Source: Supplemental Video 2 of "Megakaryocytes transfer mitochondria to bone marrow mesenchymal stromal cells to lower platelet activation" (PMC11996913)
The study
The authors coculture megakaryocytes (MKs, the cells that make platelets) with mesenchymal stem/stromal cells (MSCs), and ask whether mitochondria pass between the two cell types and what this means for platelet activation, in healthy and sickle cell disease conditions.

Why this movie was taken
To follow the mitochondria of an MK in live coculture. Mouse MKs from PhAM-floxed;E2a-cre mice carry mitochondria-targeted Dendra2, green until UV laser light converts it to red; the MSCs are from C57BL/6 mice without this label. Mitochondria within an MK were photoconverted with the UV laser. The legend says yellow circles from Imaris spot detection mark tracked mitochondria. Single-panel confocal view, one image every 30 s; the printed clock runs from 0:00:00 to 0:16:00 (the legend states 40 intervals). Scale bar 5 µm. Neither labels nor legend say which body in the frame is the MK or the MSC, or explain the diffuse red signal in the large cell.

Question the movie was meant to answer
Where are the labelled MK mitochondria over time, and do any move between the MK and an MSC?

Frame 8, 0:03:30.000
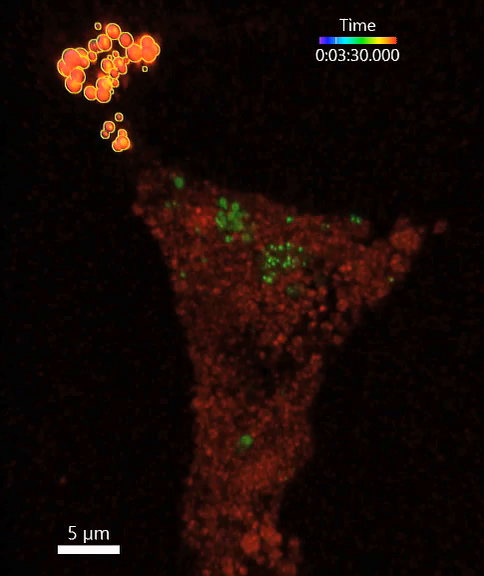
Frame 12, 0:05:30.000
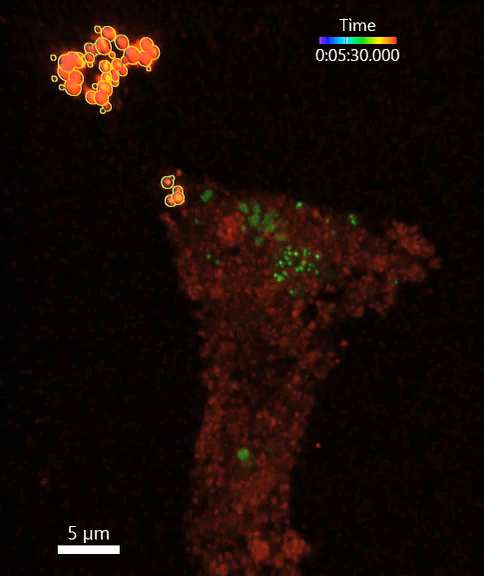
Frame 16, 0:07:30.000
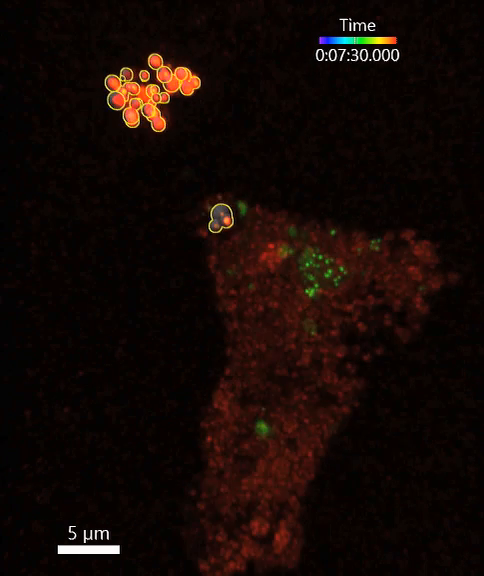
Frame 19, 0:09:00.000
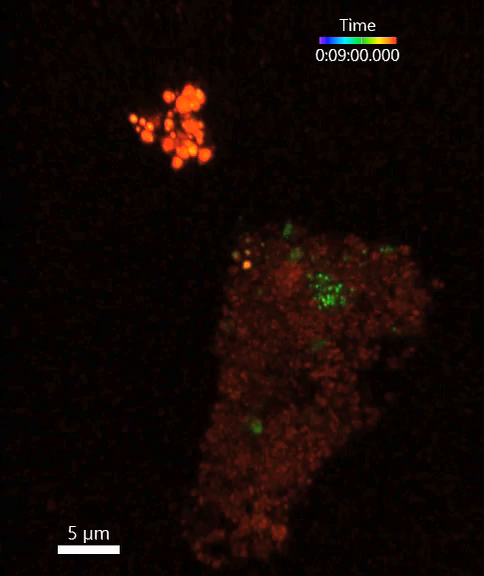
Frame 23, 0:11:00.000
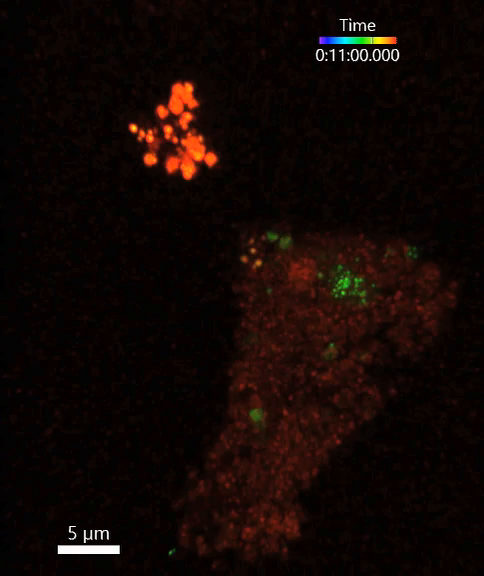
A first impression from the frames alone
A small set of converted mitochondria leaves the main population as one unit, is drawn to the large cell and stays at its corner. Seen: four or five converted spots keep a tight grouping, separate from the main group after about 2:30, reach the faint arm tip by about 4:30, lie inside the outline by 9:00 and remain at the corner to 16:00. The approach, about 3 µm/min by the notes, matches the arm's own earlier retraction speed. Known: motor-driven mitochondrial runs are usually faster. Inference: the set is reeled in as a membrane-bound fragment or in a recoiling process, not walked individually along a nanotube. This would be transfer by mechanical capture of a piece of a megakaryocyte.

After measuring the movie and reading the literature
Mitochondria cross together as one small packet
In one filmed event, about five mitochondria at the edge of a labelled cell moved off together as a compact packet, reached a neighbouring large cell within a few minutes and stayed at its corner, but the film does not show what carried them, whether they were cut off, or whether they got inside.

One event, in the only photoconversion movie, and none of the 3 other movies opened repeats it. The decisive tests (membrane labels, depth, contraction block, cutting) cannot be run on this file, and the one available test for a link back to the donor was positive in only 1 of 24 frames.

What is seen is solid. Before any overlay, small mitochondria sit at the lower edge of the labelled cluster and bud off by frames 3-4. Their different colour before and after arrival supports the same set being followed. Between frames 6 and 10 the set moved about 6.1 um in 2 min, while the donor cluster moved 0.7 um and a landmark in the large cell 1.6 um. It kept a radius near 1 um, joined the corner and stayed 3.3-4.9 um from the landmark from frame 19 to 33. The spots dim, and in the last frames lie in a rounded lobe. Frames after 33 repeat.

The cause is untested. Joint movement and the lobe fit a protrusion tip or bud better than mitochondria walking singly, and a faint strand reaches from the large cell towards the set at frames 6-8. But the speed argument fails: 0.05 um/s is within the paper's own mitochondrial track speeds. Matching arm retraction also fails, since in frames 6-10 the set moved nearly four times as far as the cell landmark; only in frames 10-13 do the two move largely together.

Nor is a severed fragment shown. In frames 13-19 the donor cluster moved in the same direction with the separation at 11.6-13.2 um. A remaining link could do this, but the donor moved farther than the group, and cell flow in the same direction leaves donor migration or some drift possible.

My reading, at about 0.45, is a donor protrusion tip caught and drawn to the large cell; a thin nanotube (0.30) and a severed fragment (0.15) remain. One flat panel cannot say whether the packet is inside, on, or above the cell.

Video 1 shows mitochondria in line in a visible bridge; sampled human movies show filaments appearing in stroma. The source legend already claims this transfer, with Cx43 and possibly nanotubes as mechanism; in what I read it does not describe packet movement. Engulfed migrasomes, blebs and fragments are known. What is left as new is the manner of movement in one cell pair.

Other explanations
1) Transport in an undetected thin nanotube, as the authors suggest: about 0.30. For: 3.0 um/min = 0.05 um/s lies within the paper's own track speeds (Suppl Fig 8C, control box about 0.04-0.07 um/s, human cells), and the group outran the cell landmark. Against: compact grouping during the run.
2) Fully severed membrane-bound fragment, the first reader's favoured form: about 0.15. For: gap at background in nearly all frames tested, lobe at the end. Against: donor later moves the same way at 11.6-13.2 um separation, which is weak, since donor migration or shared drift also gives it.
3) Artefact of drift, focus or tracking: about 0.05. For: cell flow shares one direction in frames 13-19. Against: in frames 6-10 the group moves 6.1 um and the donor 0.7 um.
4) Loose debris or a platelet carried by chance: about 0.05. Against: traced back to the donor cluster edge.
Cutting across all: the packet may lie on or above the large cell and not within it; one 2D panel cannot tell, and the spots stay at the very edge.

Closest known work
Nearest opened: PMC11996913, the source: same movie, same transfer claim; what is left is only the manner of movement (one compact set) in 1 event.
PMC11473597 (passages opened): migrasomes can be engulfed by neighbouring cells, and damaged mitochondria can be loaded into migrasomes; differs in cell types and in being left behind by migrating cells.
PMC5133614 (passages opened): melanosome-carrying blebs pinch off and are engulfed; it also summarises an older model in which a protruding tip is engulfed. Different organelle and cells.
PMC9537123 (passages opened): stem cells including MSCs phagocytose apoptotic cell fragments, with live imaging; here the donor is not shown to be dying.
Not opened: PMC9902133 (platelet mitochondria and MSCs); trogocytosis reviews PMC7956485, PMC8850298.

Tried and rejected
Measurements against the reading: (a) group speed is ordinary for the paper's own tracks; (b) the claimed match to arm retraction is not reproduced: the faint tip moved about 3.9 um over frames 1-6, about 1.5 um/min (threshold-dependent), and in frames 6-10 the landmark net speed was 0.8 um/min against 3.0 for the group; (c) a link to the donor showed in 1 of 24 frames; (d) in frames 13-19 the donor moved farther than the group, 8.4 against 7.3 um, and in frames 15-16 faster, so a taut link does not simply explain it; (e) cell flow shares one direction, so part of this movement may be drift; (f) Video 1 shows in-line movement; (g) spots dim and stay at the edge.
Dropped: tip tracking after frame 7, which jumped to the group or cluster; the parallel-line tether test, contaminated by glow; low landmark in frames 1-2, mis-tracked; radius of gyration before frame 6 (hand seeds). The landmark itself jitters by 0.5-2.5 um/min when the cell is nearly still, so only net displacements are used.

